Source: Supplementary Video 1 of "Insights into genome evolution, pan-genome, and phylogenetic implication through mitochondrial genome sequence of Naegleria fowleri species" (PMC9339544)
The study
The authors obtained cerebrospinal fluid (sample AY-27) from a 28-year-old male patient in Karachi with primary amoebic meningoencephalitis, a brain infection caused by the amoeba Naegleria fowleri. They examined the fluid by microscopy and PCR, then sequenced the mitochondrial DNA of the isolate and compared it with other Naegleria sequences.

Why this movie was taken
It is part of the direct microscopic examination of the patient's fluid, done on a compound microscope at 40× after incubating the sample at 37 °C for 30 min. It is a single transmitted-light view; no stain or fluorescent marker is described. A red arrow drawn in the first frame points to a cell; in the paper's related still image the arrow indicates N. fowleri. The other cells and the dark edge at the top are not identified. The framing differs between the first and last frames, so the camera or slide may have moved. No clock, scale bar or frame interval is given.

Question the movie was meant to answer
What do the amoebae in the fluid look like, and what, if anything, do they do over time?

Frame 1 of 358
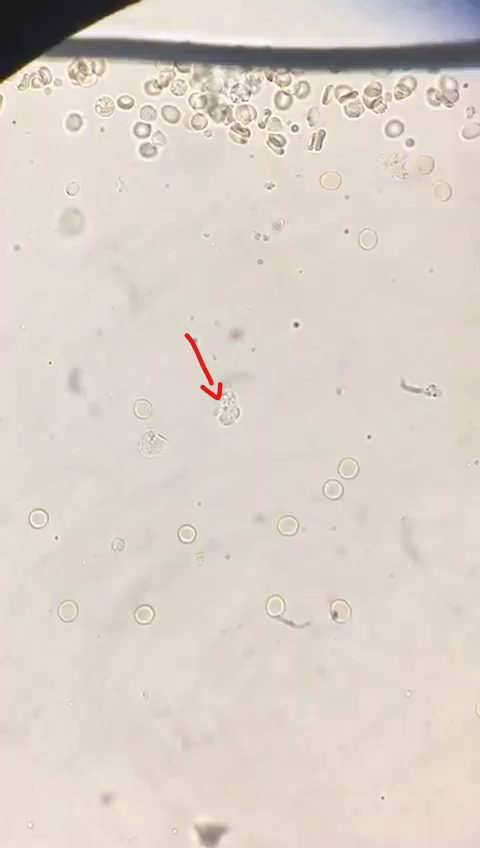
The system is a drop of cerebrospinal fluid from a patient with amoebic meningoencephalitis, in which a free-living amoeba has become a tissue-destroying parasite among the host's own cells. In other work, Naegleria fowleri trophozoites crawl by pushing out blunt, actin-driven lobes into which the cytoplasm flows, while a contractile vacuole expels water. The same feeding form ingests bacteria in the wild and damages and engulfs host cells in the brain. Keeping the sample at 37 °C should keep live trophozoites active, so the test is whether a suspect cell changes shape and crawls.

The arrowed cell fits a trophozoite: it is granular, irregular and two-lobed, and longer than the smooth, ring-like cells around it. Those are probably red blood cells, since some in the crowd along the dark boundary lie edge-on as flattened discs; if so, they suggest bleeding into the fluid, or blood introduced by the puncture. If they are about 7–8 µm wide, the arrowed cell is roughly 13 µm long, within the trophozoite range. The rounder granular cell beside it could be a leukocyte or a rounded amoeba, and activated leukocytes also crawl. A single frame cannot show motility, so whether the arrowed cell is actively moving remains open.

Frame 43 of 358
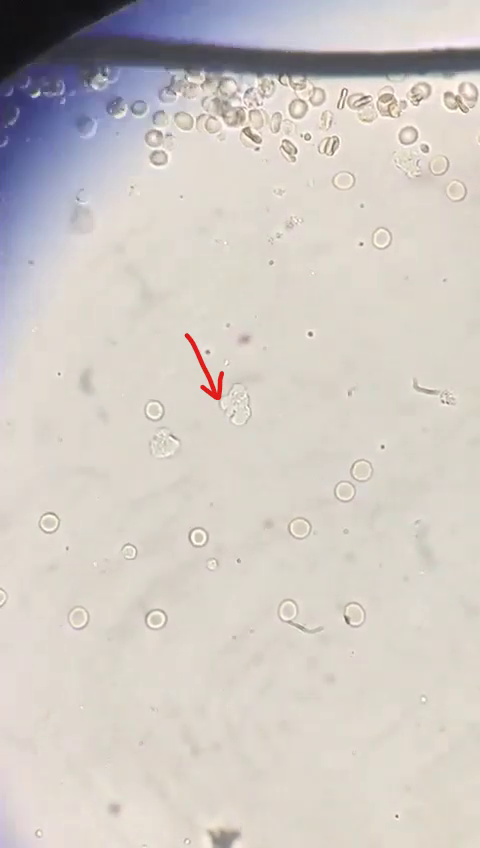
The arrowed cell may be starting to reshape, but nothing here yet counts as crawling. Its narrow two-lobed outline has become broader and more scalloped, with a thin, clear bulge on the side facing the granular neighbour. A trace of this bulge was already there in the first frame; it now stands out further, by at most about a fifth of a red-cell width, while the far side of the cell stays put. In a Naegleria trophozoite, such a bulge could be a lobopodium: actin pushes the cell edge out before granular cytoplasm flows in. However, focus shifted over the same interval, and the red cells' rims and the neighbour's outline also sharpened, so part of this lobe may simply have come into view.

The cells all shift together and largely keep their spacing, which points to the slide or camera moving. Against the nearest red cell, the arrowed cell changes position by only a fraction of a red-cell width. At an ordinary video rate this interval would last only a second or two, probably too short for obvious travel, so the stillness does not argue against a live amoeba. The granular neighbour stays rounded and in place, and its identity remains unresolved.

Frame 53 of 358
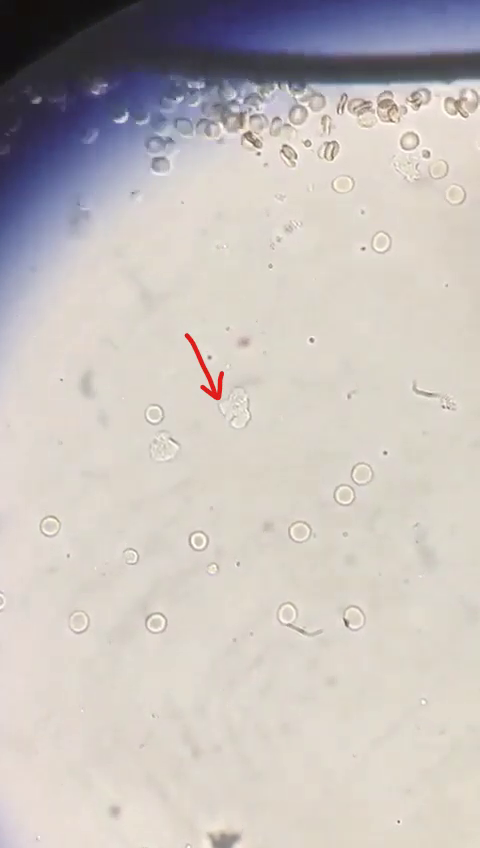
The arrowed cell holds its shape and place over this short interval, so active crawling is still not shown. Its scalloped outline and the thin, clear bulge on the side facing the granular neighbour both persist, which makes a momentary flicker an unlikely explanation for the bulge. The bulge does not clearly lengthen, and granular cytoplasm does not visibly stream into it, as would be expected of an advancing lobopodium.

In other work, Naegleria amoebae crawl at up to about 1–2 µm per second. If these ten frames were recorded at an ordinary video rate, they span about a third of a second, so even a fast trophozoite would move less than a tenth of a red-cell width. The stillness therefore cannot separate a live amoeba from a resting or dying one, or from a leukocyte.

The granular neighbour and the probable red cells also keep their shapes and spacing. Cells near the dark boundary fade only as the illumination shifts.

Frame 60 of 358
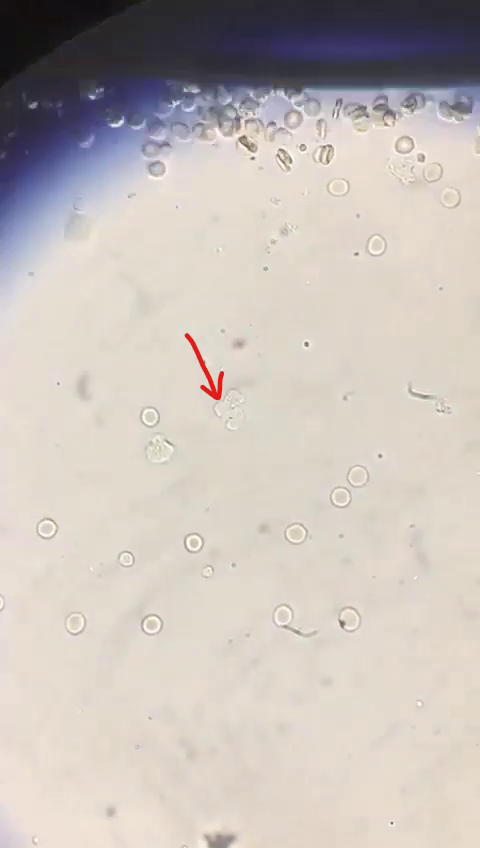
The arrowed cell still shows no crawling, although its lobes now look more separate, with clefts between an upper, a lower and a side lobe. Most of this change appears within about one frame and then persists, with no gradual advance of a cell edge. Actin-driven lobopodia extend over seconds, so an abrupt change like this more likely comes from a shift in focus or video compression than from the cell reshaping.

The cell also keeps its spacing from the nearest red cell and the granular neighbour, while the whole field drifts together. The neighbour stays rounded, and its coarse granules stand out more, which could fit either a granulocyte or a rounded amoeba.

A deeply lobed outline fits a trophozoite with several blunt projections, but a crawling leukocyte or a blebbing, damaged cell could look similar. Separating them would take a lobe that steadily extends and fills with granular cytoplasm, or a contractile vacuole that fills and empties; neither is visible here.

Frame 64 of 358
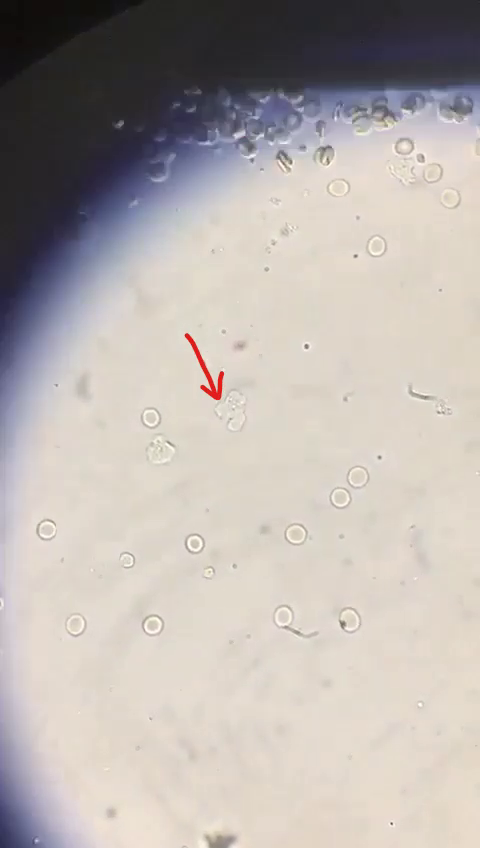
The amoeba suspect still does not crawl: the arrowed cell keeps its three-lobed form and its spacing from the nearest red cell and the granular neighbour. Its lower lobe looks longer and more continuously outlined, but this appears mainly at the last frame, as the dark edge of the light field sweeps inward. Refraction at the margin of a thin, nearly transparent cell depends on the lighting angle, so the shift probably redraws this lobe without actin having pushed it out.

The persistence of separate lobes fits a trophozoite with blunt projections, but does not exclude a leukocyte or a blebbing cell. The neighbour remains compact and granular. The probable red cells near the boundary disappear into shadow; they have not visibly lysed or been engulfed.

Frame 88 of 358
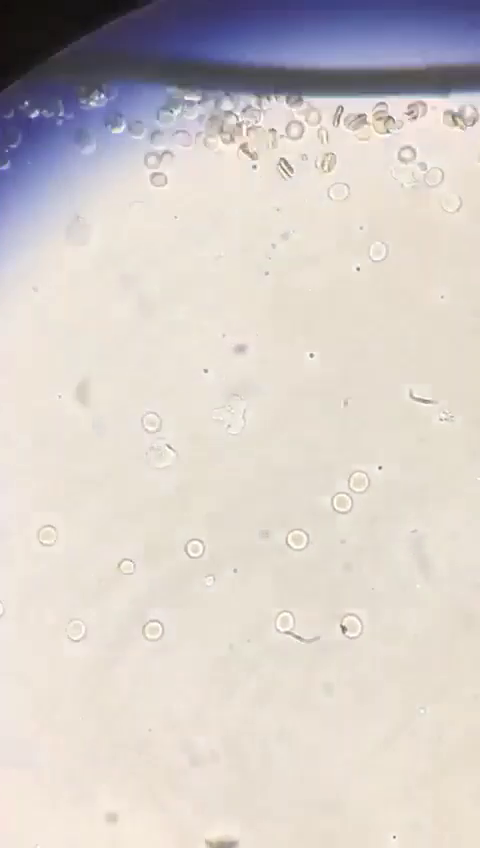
The arrowed cell does not travel, but the clear bulge facing its neighbour has probably lengthened into a narrow projection. While the shadow swept in and back out, this tip moved out by roughly a fifth of a red-cell width, and the far side of the cell stayed in place. At an ordinary video rate that is about 1.5 µm in under a second, fast but possible for an actin-driven lobopodium or a pressure-driven bleb; Naegleria uses both (PMC13598255). An active leukocyte could also do this.

The rest of the cell is harder to read. The clefts between its lobes fade and it looks pale and ragged, which could mean the lobes are drawing together, but the neighbour's granules and several red-cell rims fade too, so lighting or focus explains that part better. Fading alone would not move the tip outward.

The neighbour now looks rounder and smoother, but the same change prevents calling this a loss of granules. The probable red cells reappear intact as the shadow withdraws, so they had not lysed. They crowd against a distinct dark band, several edge-on and closely stacked. The band may be a fluid or coverslip edge where flow passively gathered them.

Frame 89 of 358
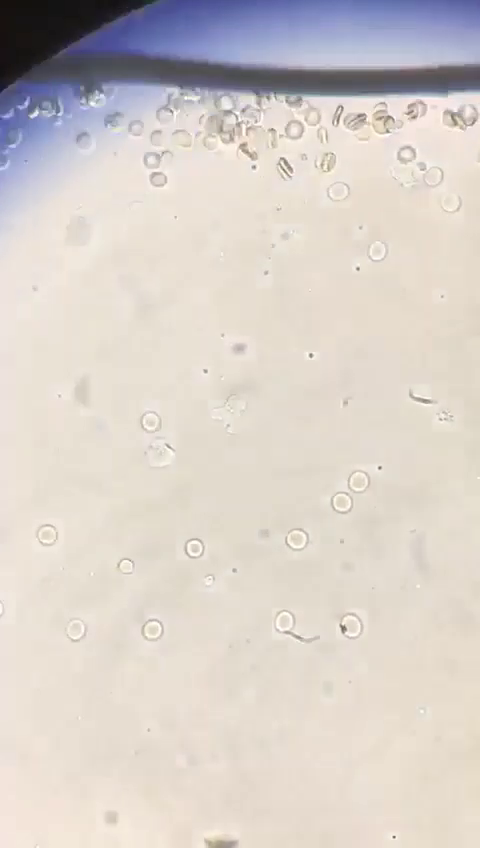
The amoeba suspect does not crawl or reshape in any way this single-frame step could establish. The clefts between its lobes reappear, with a small lower lobe looking almost detached, while its spacing from the nearest red cell and the granular neighbour holds. At an ordinary video rate, even a fast Naegleria would advance less than a tenth of a micrometre, so actin could not have rebuilt these lobes. The neighbour's granules and several red-cell rims sharpen at the same moment, which points to focus or video compression. The lobes' apparent merging in the last note was therefore probably not retraction, and the neighbour had not lost its granules.

Near the dark band, a second pale, ragged, granular cell lies among the probable red cells and resembles the arrowed one. It could be another trophozoite or a leukocyte. Their shared irregular outline shows that shape alone cannot identify either cell.

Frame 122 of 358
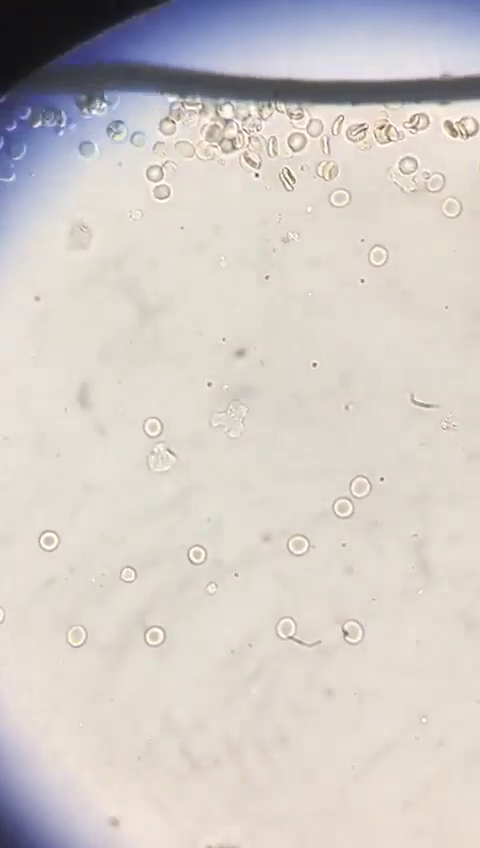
The suspected amoeba is reshaping without travelling. The projection toward its neighbour has become a blunt, square-ended lobe, its tip about a tenth of a red-cell width further out, and the lower lobe that looked almost detached is joined to the body. The whole now reads as one thin cell with granular cytoplasm in its upper part and clearer side and lower lobes, as in a flattened trophozoite leading with hyaline lobopodia. Granules across the field sharpen early in this interval, so part of the new detail is better focus, but nearby red-cell rims then stay much the same while the lobe broadens. At an ordinary video rate, the interval is about one second, in which even a fast Naegleria would travel only about a quarter of a red-cell width.

The granular neighbour now looks more angular and folded, with a pointed side; it could be reshaping, but focus explains this equally well. Near the dark band, a round cell shows internal clefts dividing it into segments, possibly the lobed nucleus of a neutrophil. Neutrophils commonly flood the fluid in this infection, which keeps leukocytes a serious alternative for the unidentified granular cells.

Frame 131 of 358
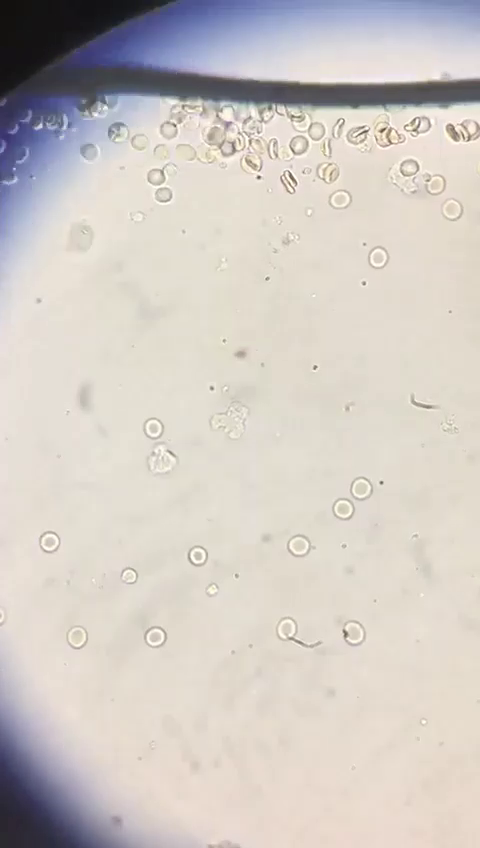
The suspected amoeba does not crawl, and no lobe visibly advances. The arrowed cell keeps its spacing from the nearest red cell and the granular neighbour, and its outline stays broad and scalloped, with several blunt lobes joined to one body. At an ordinary video rate, this is about a third of a second, too short for even an active trophozoite to travel visibly. The neighbour's coarse granules and streaks stand out more and its pointed side is less obvious, but rims and granules flicker as the lighting shifts, so this is not evidence that it reshaped.

Near the dark band, the round cell with internal clefts keeps its segmented look while the shadow sweeps over it and withdraws, so the clefts probably belong to the cell. However, it is only slightly wider than the red cells around it, smaller than I would expect for a neutrophil. My earlier neutrophil reading is therefore weaker; a folded or damaged red cell is also possible.

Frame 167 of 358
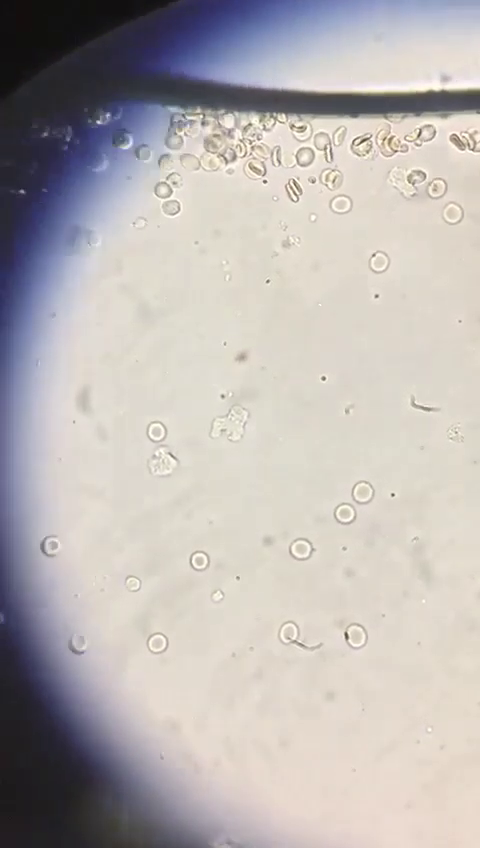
The suspected amoeba keeps reshaping in place while fluid moves past it. The lobe toward its neighbour bends away from the dark band, and the space between it and the lower lobe deepens into an arch. Specks now sit inside that lobe, so granular cytoplasm may have entered what began as a clear bulge. Nearby red-cell rims keep the same sharpness, so focus does not explain the change. The cell body stays put, as an attached trophozoite or leukocyte might while it extends a lobe.

Several tiny suspended particles shift by about half a red-cell width relative to the glass, all away from the dark band and partly sideways along it. A shared direction points to slow flow rather than swimming bacteria or purely Brownian jostling. The lobe points against the sideways part of this flow, so the flow did not simply drag it out. The isolated red cells creep the same way more slowly, and the dark band edges inward by a third to half a red-cell width, which supports a moving fluid edge, perhaps from drying.

Near the band, a red cell slides across the second ragged, granular cell and begins to tip, exposing more of it. This looks like passive displacement, with no engulfment visible.

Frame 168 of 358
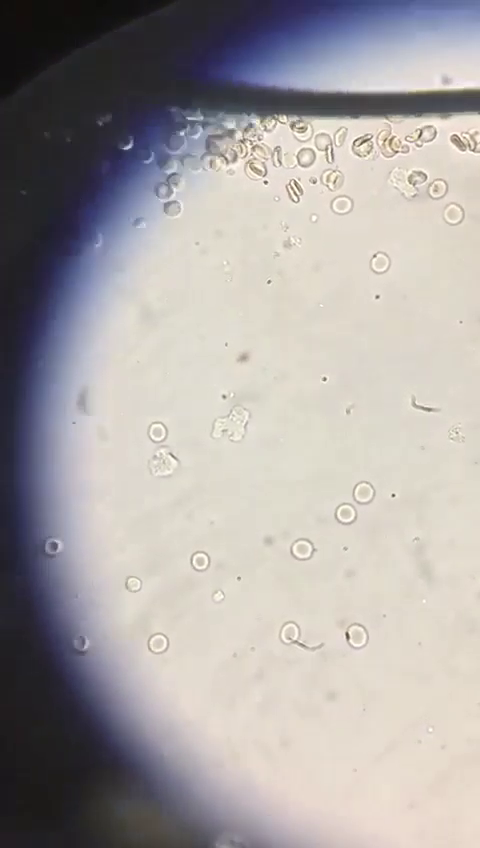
The living system does not visibly change in this single-frame step. The suspected amoeba neither crawls nor extends a lobe, and it keeps its place beside the settled red cell and the granular neighbour while the whole field shifts very slightly together. At an ordinary video rate this is about a thirtieth of a second, too brief for actin to reshape a cell visibly, so the stillness says nothing about whether it is alive.

The arrowed cell's scalloped, several-lobed outline does survive another inward sweep of the shadow. That supports the lobes being real parts of the cell, though not that they are advancing lobopodia; the shadow's edge also stays well away from this cell, so the test is a mild one.

Probable red cells caught at the shadow's edge now look like crescents because only one rim catches light. They have not shrunk, lysed or been engulfed, and those still fully lit keep their ring or disc shapes.

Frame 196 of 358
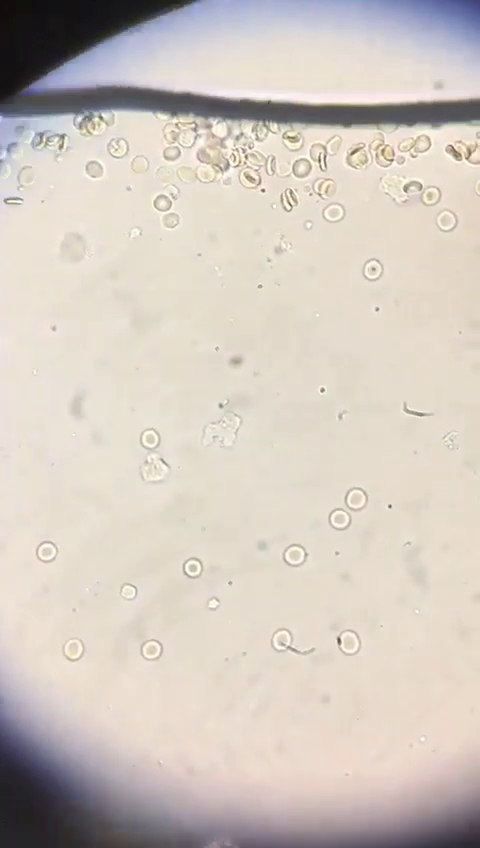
The suspected amoeba goes on changing shape slowly, while fluid flows past and its body stays anchored. The lobe toward its neighbour reaches further away from the dark band as a foot-like extension, by roughly a tenth of a red-cell width, and the broad dome of its upper lobe sinks toward the body by a similar amount. Extension on one side with withdrawal on another is how a crawling trophozoite or leukocyte redistributes its cytoplasm. At an ordinary video rate this is about one second, and there is no clear net travel.

Tiny particles again drift a third of a red-cell width or more away from the dark band and sideways, a few others stay put on the glass, and the isolated red cells creep by about a tenth of a width. One dark particle moves from the rim to the centre of a red cell. It most likely drifts over the cell, so the spot should not be read as a nucleus or ingested organism.

As the shadow withdraws, intact discs, edge-on rods and the cell with internal clefts reappear by the band. A few pale discs among them could be red cells that have lost haemoglobin, but cells lying out of focus would look similar.

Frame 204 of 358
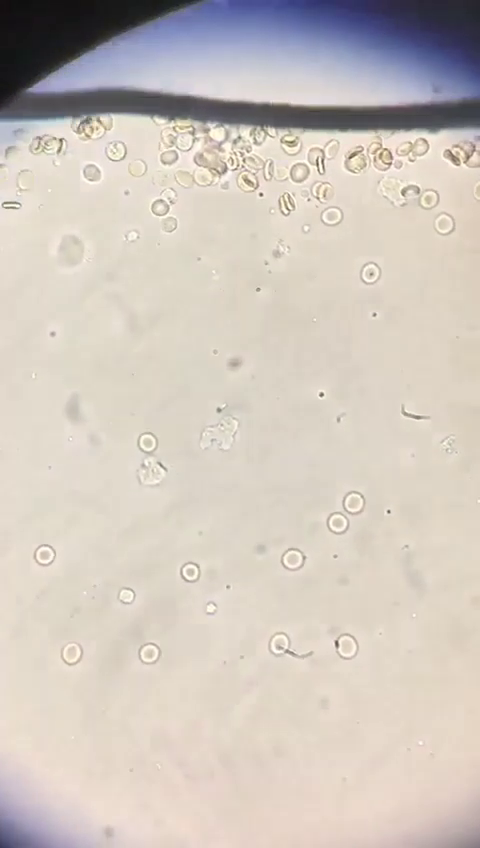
The system does not visibly change over these eight frames, about a quarter of a second at an ordinary video rate. The suspected amoeba keeps its blunt lobes and its spacing from the nearest red cell and the granular neighbour, while the settled cells shift slightly together. The neighbour's coarse streaks sharpen and its outline looks rounder, but its edge varies this much from frame to frame, so neither active reshaping nor degranulation is shown. Any particle drift is too small to test the slow flow again.

Among the settled red cells farther from the band, two smaller bodies, one squarish and one star-shaped, hold their forms throughout. They could be crenated or fragmented red cells. Red cells crenate when salt concentrates around them and draws water out, which would fit a drying edge, but most nearby red cells remain smooth, so any such stress is not uniform. The star-shaped body, about half a red-cell width, could instead be a platelet or debris.

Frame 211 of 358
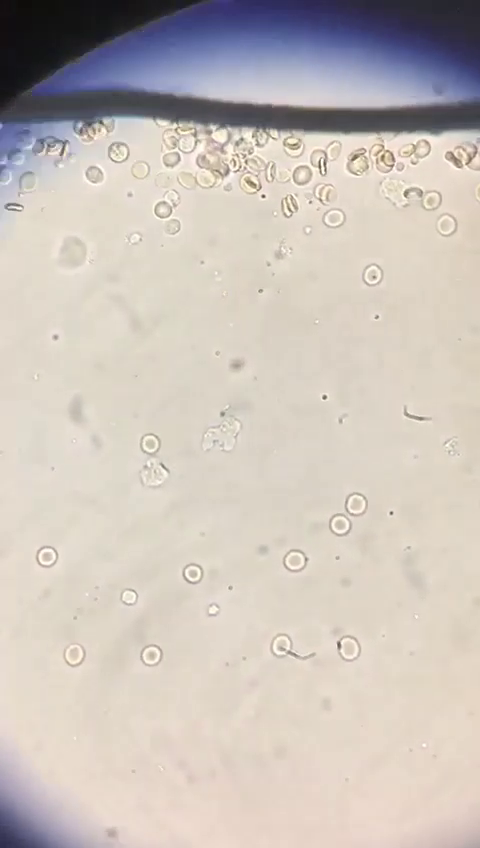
The cells do not visibly change over these seven frames, about a quarter of a second at an ordinary video rate. The suspected amoeba keeps its blunt lobes and its spacing from the nearest red cell and the granular neighbour, which is too short a test of crawling.

The interval is long enough to test something faster. In other work, Naegleria can transform from the crawling form into a swimming flagellate, so the thin curved thread touching one settled red cell might be mistaken for a flagellum. It holds the same bend throughout, whereas an actively beating flagellum would change shape within this time. A similar bent thread lies free of any cell, so both are more likely fibres, debris or possibly filamentous bacteria.

Beside the band, several probable red cells abruptly look embossed in the last frame because the shadow lights them obliquely; their positions and outlines hold, so they have not swollen or lysed.

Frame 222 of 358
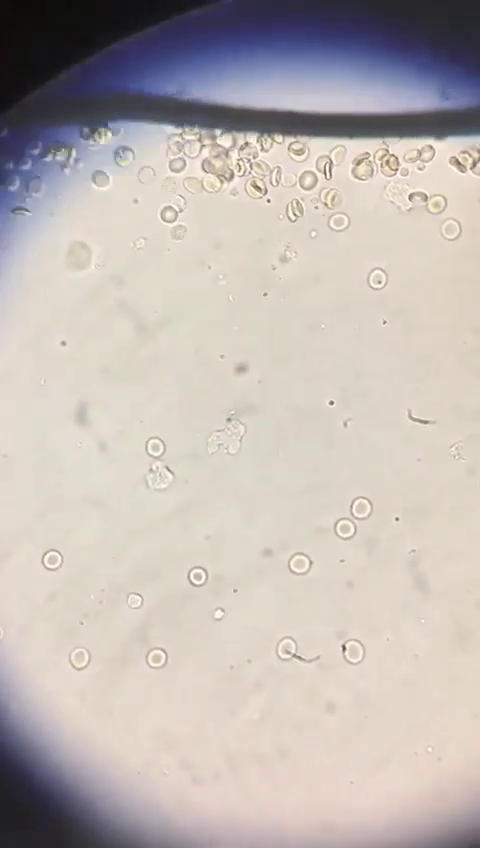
Slow flow through the fluid continues, while the suspected amoeba and its granular neighbour stay where they are. A few tiny suspended particles move about a tenth of a red-cell width farther than the nearby red cells, again away from the dark band. That is close to the limit of what can be measured, but the direction matches the earlier drift. At an ordinary video rate, the interval is about a third of a second, so the fluid would be moving at roughly 2–3 µm per second, somewhat faster than the top crawling speed reported for Naegleria. Displacement alone would therefore be poor evidence of crawling here; an amoeba would need to reshape or move against the flow.

Over this short interval the arrowed cell does neither measurably, keeping its blunt lobes. One dark drifting particle now reaches the edge of its upper lobe; it arrives with the flow, so the amoeba has not visibly captured it. The dark particle seen over a red cell continues across that cell at about the speed of the others, so it is passing over it and is not stuck. The bent threads still do not beat, which further weakens a flagellar reading.

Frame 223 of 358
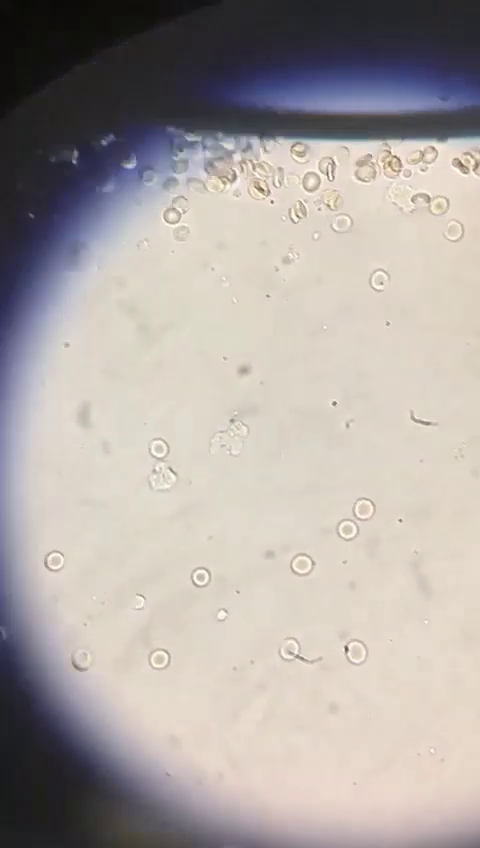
The living system does not visibly change in this single-frame step. The suspected amoeba keeps its blunt lobes and its place beside the settled red cell and the granular neighbour, while the whole field shifts slightly together. At an ordinary video rate this is about a thirtieth of a second, too brief for actin to advance a lobe or for the slow flow to be tested.

The shadow sweeps in again, and probable red cells by the band fade or shrink to bright slivers; they have not lysed or been engulfed. It also almost hides a large, pale, round body, seen just before and about one and a half red-cell widths across. This could be a leukocyte or a rounded amoeba lying out of focus, though defocus could also enlarge a red cell. The small squarish body now shows only part of its rim, too abruptly for crenation or breakage, so its shape is weaker evidence of osmotic stress.

